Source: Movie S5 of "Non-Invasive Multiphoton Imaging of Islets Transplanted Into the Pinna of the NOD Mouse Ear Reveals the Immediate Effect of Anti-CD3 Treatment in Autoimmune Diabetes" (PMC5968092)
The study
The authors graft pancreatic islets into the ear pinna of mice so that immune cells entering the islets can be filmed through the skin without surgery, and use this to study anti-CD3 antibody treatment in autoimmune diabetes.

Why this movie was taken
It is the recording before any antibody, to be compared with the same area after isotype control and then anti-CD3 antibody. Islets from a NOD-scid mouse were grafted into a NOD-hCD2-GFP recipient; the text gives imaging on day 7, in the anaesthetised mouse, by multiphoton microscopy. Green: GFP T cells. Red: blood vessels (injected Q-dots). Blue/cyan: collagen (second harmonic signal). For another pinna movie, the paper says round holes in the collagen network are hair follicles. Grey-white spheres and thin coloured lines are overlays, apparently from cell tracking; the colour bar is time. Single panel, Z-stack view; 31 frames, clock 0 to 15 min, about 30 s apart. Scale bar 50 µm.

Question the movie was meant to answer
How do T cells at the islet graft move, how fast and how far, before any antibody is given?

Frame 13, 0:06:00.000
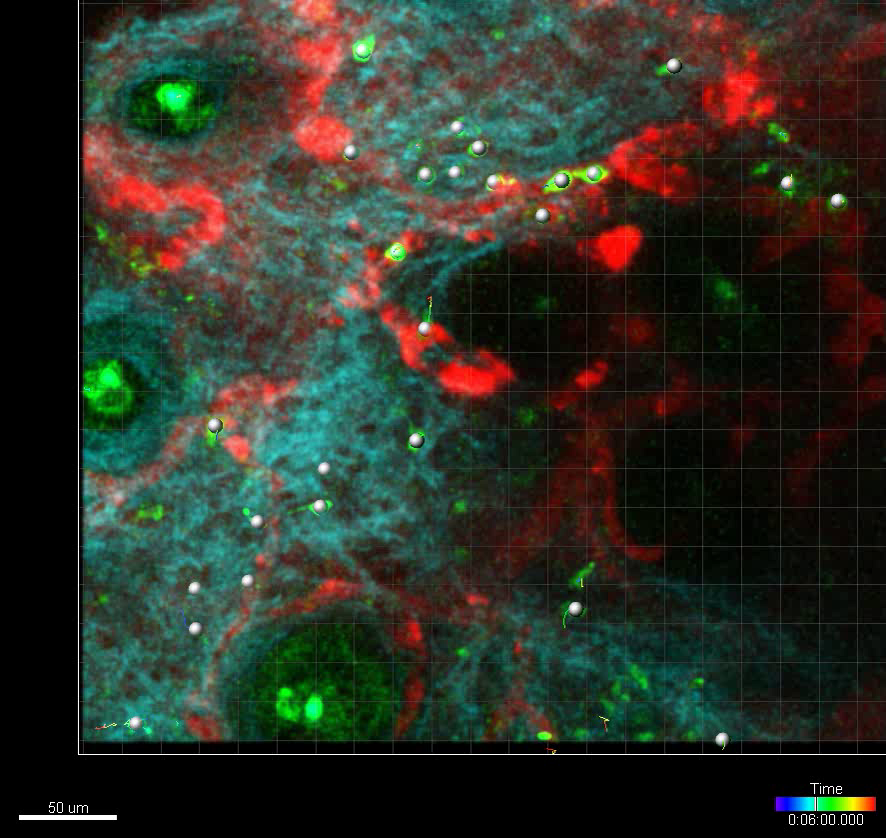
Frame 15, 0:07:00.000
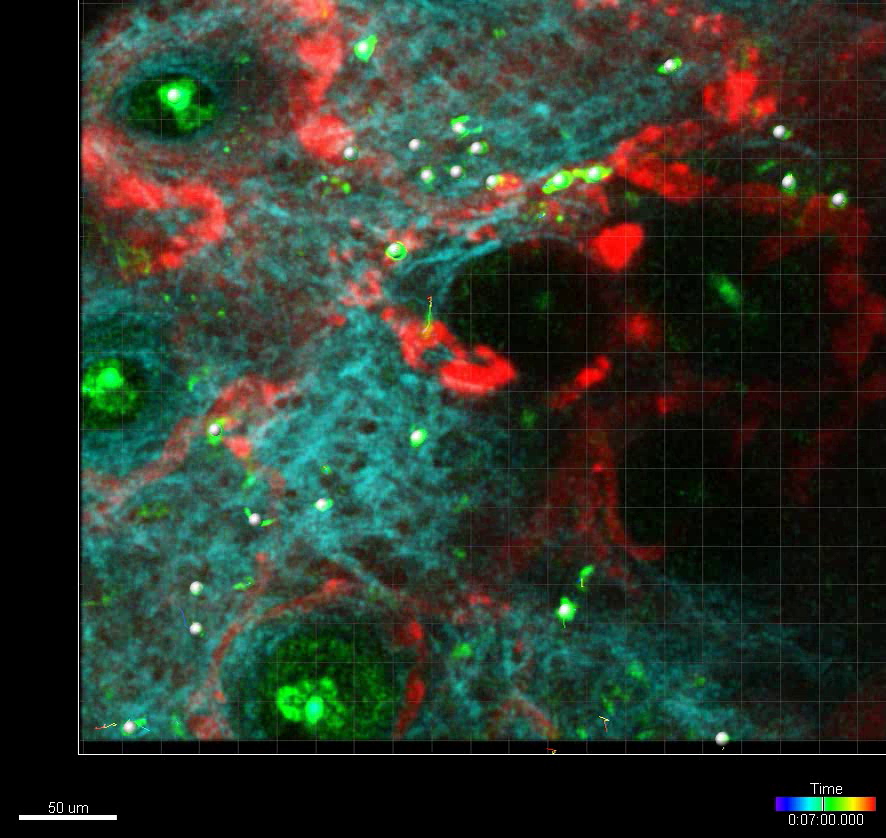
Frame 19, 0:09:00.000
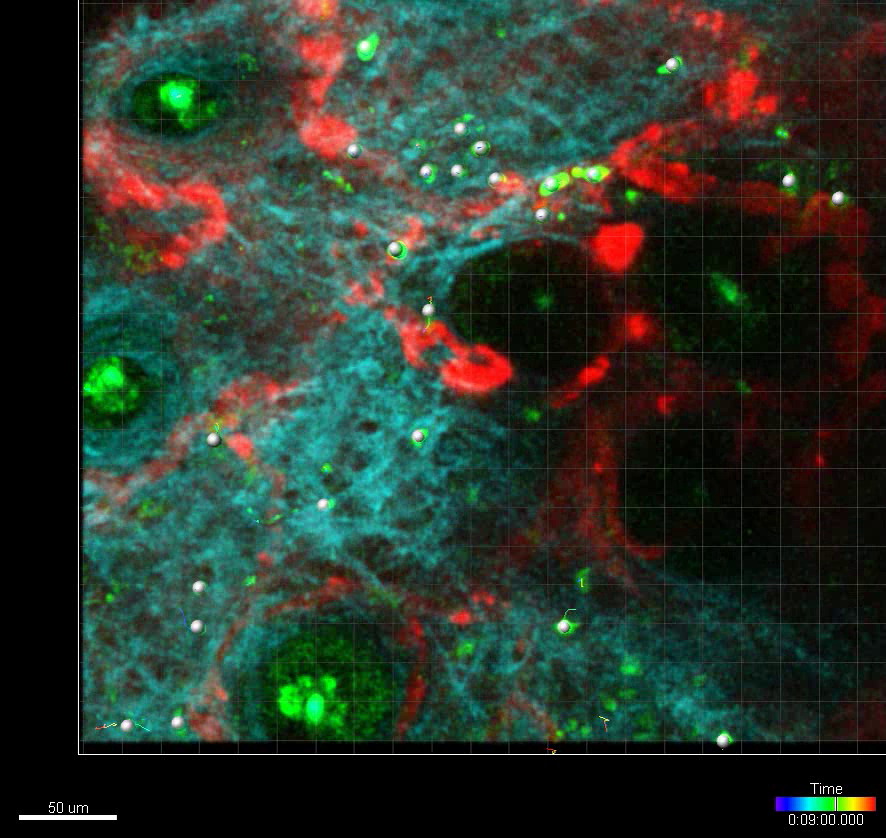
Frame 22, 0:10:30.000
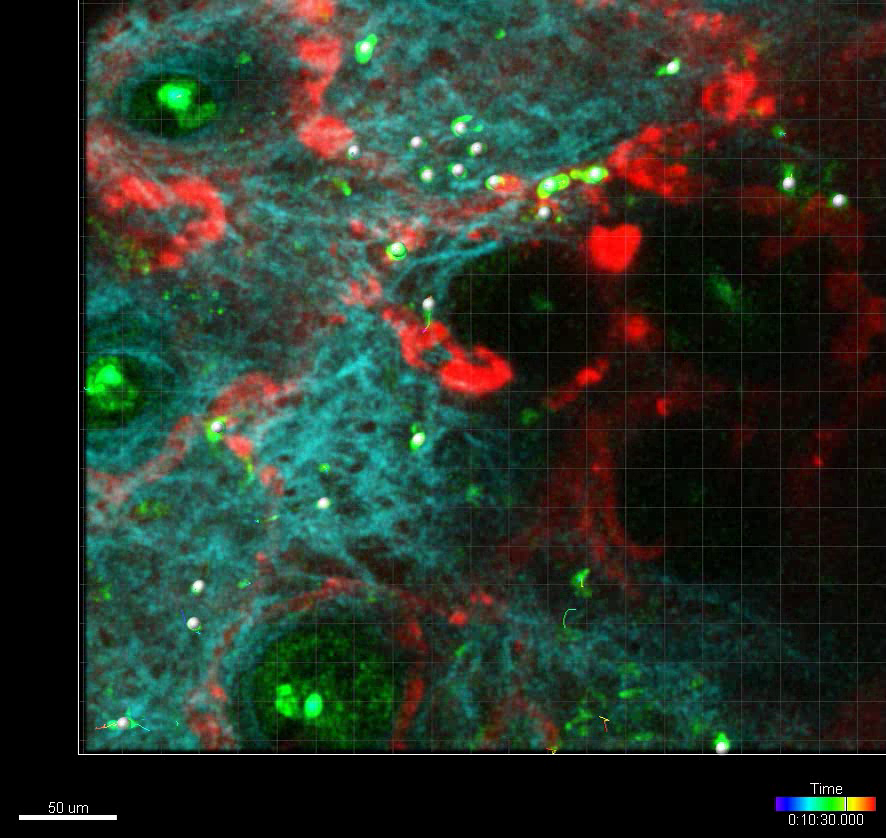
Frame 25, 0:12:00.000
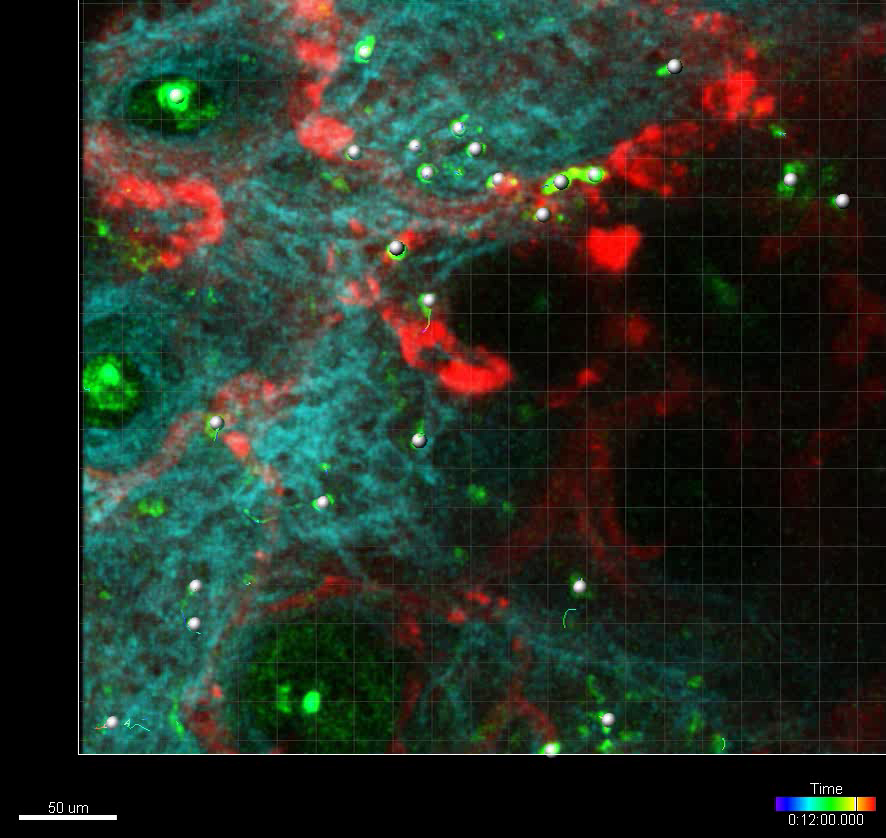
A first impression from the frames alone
A long-arrested T cell leaves a vessel over about 6 min, then pauses just outside. Seen: the cell's marker and GFP overlap the Q-dot signal with almost no movement until about 6:00. GFP lies beyond the wall by 9:00, and from 12:00 a compact body stands clear of the vessel. It then becomes lobed and stays within a few µm to 15:00. Known: T cells arrest, send a protrusion through endothelium, pull the body through, and can be slowed beneath the wall. Inference: this may be one full sequence of arrest, exit and perivascular pause. Caveats: the projection cannot place the cell in the lumen. The time-coded track line is drawn over the exit path from the first frame and is itself greenish, so part of the streak at 7:30-10:30 may be overlay. The clear body from 12:00 does not depend on the overlay.

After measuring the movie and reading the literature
T cell leaves a vessel's side and lingers
One T cell that overlaps a blood vessel near grafted islets slides about 19 µm off it and stays beside it, but the movie cannot show whether it came out of the blood or was outside the vessel all along, and very probably the same cell later walks back to that vessel.

First, what could not be tested: whether this cell was ever inside the vessel. That needs raw z-slices and a wall label. The claim that it came out of the blood is therefore open, and everything here concerns one cell.

The movement is real. In S5 a GFP T cell overlaps the Q-dot signal of the central vessel and stays within about 3 µm for at least 6 min, then moves 19.4 µm off it and stops beside it. This is the largest net shift among 38 linked marker tracks, though several short tracks have higher net rates. A bright neighbour moves 3.5 µm, sideways. The vessel edge shifts up to 7 px the same way, against 35 px for the cell. With track line and markers masked, green leaves the vessel area and appears further along the path. About five other vessel-touching markers, counted by eye, did not leave.

The sequence needs correction. GFP is outside the red edge from the first frames, so no purely intravascular stage is recorded.

Evidence for exit from blood: red under the cell is low while it is there and recovers afterwards, as if the body displaced plasma. Evidence against using that: in S7 red also falls under the cell arriving from outside. In S6 a cell in the matching place is off the vessel in 11 of 11 sampled frames. At the start of S7 it is within 1 µm of its last S6 position relative to the neighbour; it then walks 38.6 µm back and parks on the same vessel's edge, about 12 µm from its S5 start. In S2, T cells sit on, leave and cross vessels in projection. Planes reported as 6.23 µm apart cannot resolve a wall.

My commitment: a vessel-associated cell leaves the vessel's side and lingers (seen). An extravascular cell detaching is slightly more likely (50%) than diapedesis (40%); non-contact overlap or artefact make up the rest. These are judgements, not measurements.

The paper does not describe the event. Figure 3 shows the field, dots for tracked cells and pooled speeds; the text reports increased motility after anti-CD3. Arrest and slow extravasation in NOD islets are already published with 3D evidence (PMC6365440). What remains is one ear-graft example and one cell's probable return to its vessel in the anti-CD3 movie. That return has inferred identity and no concurrent control, and returns by other cells were not counted, so no effect of the antibody on it is claimed.

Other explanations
1. Diapedesis caught mid-course, about 40%. For: stationary phase with a protrusion outside, then an elongated body moving out and rounding, and refilling of the Q-dot dip. Against: no lumen-only stage in any of 31 frames; projection of planes stated as 6.23 µm apart for the 30 s Babraham movies; the dip is not specific.
2. Cell above or below the vessel with no contact, about 8%. For: projection, and S2 cells cross vessels. Against: at least 6 min at one vessel point, and a later return close to it.
3. Drift, focus change or overlay, about 2%. For: brightness changes at frames 13-15 as the move begins, and the vessel edge shifts up to 7 px the same way. Against: a 35 px shift, stationary neighbours, masked-pixel measurement.
4. Re-entry into blood in S7: untested; the cell remains visible at the vessel edge.

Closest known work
Nearest, opened: PMC6365440, intravital two-photon of NOD islets. T cells arrest in islet vessels and cross, median 63 min from arrest to completed extravasation; more often they release into blood (43 min median). Same: arrest at a vessel and moving away from it in autoimmune islets. Differs: native pancreas, transferred activated BDC-2.5 cells, 3D evidence, completion only in islet microvessels. Left as new: only an ear-graft example without 3D proof, and one cell's probable return to the vessel.
Not opened (abstract openings only): PMC9715433, lymph-node venules, T and B cells crawl in a perivascular channel after crossing; PMC5821889, T cells within glomerular capillaries; PMC6440485, T cells within ear lymphatics.
Searches for anti-CD3 motility, perivascular crawling and re-entry gave no report of return to a vessel after anti-CD3; these are limited title and abstract searches.

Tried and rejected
Drift as the cause: rejected, with up to 7 px of vessel-edge shift conceded. Hair-bulb and red-clump centroids: too unstable to use. Local registration: noisy, with 2-4 px jumps, possibly locked to the fixed grid, not relied on. Q-dot dip as proof of a luminal position: also present on arrival from outside in S7, not diagnostic. Occlusion test on collagen: mixed, blue under green cells usually somewhat lower than around them, with exceptions. Plasma leak at the exit place: haze rises near the cell (44 to 118) but also at control places (to 72-81), not specific. Not done: counting vessel exits and returns in S2, S7 and S8.

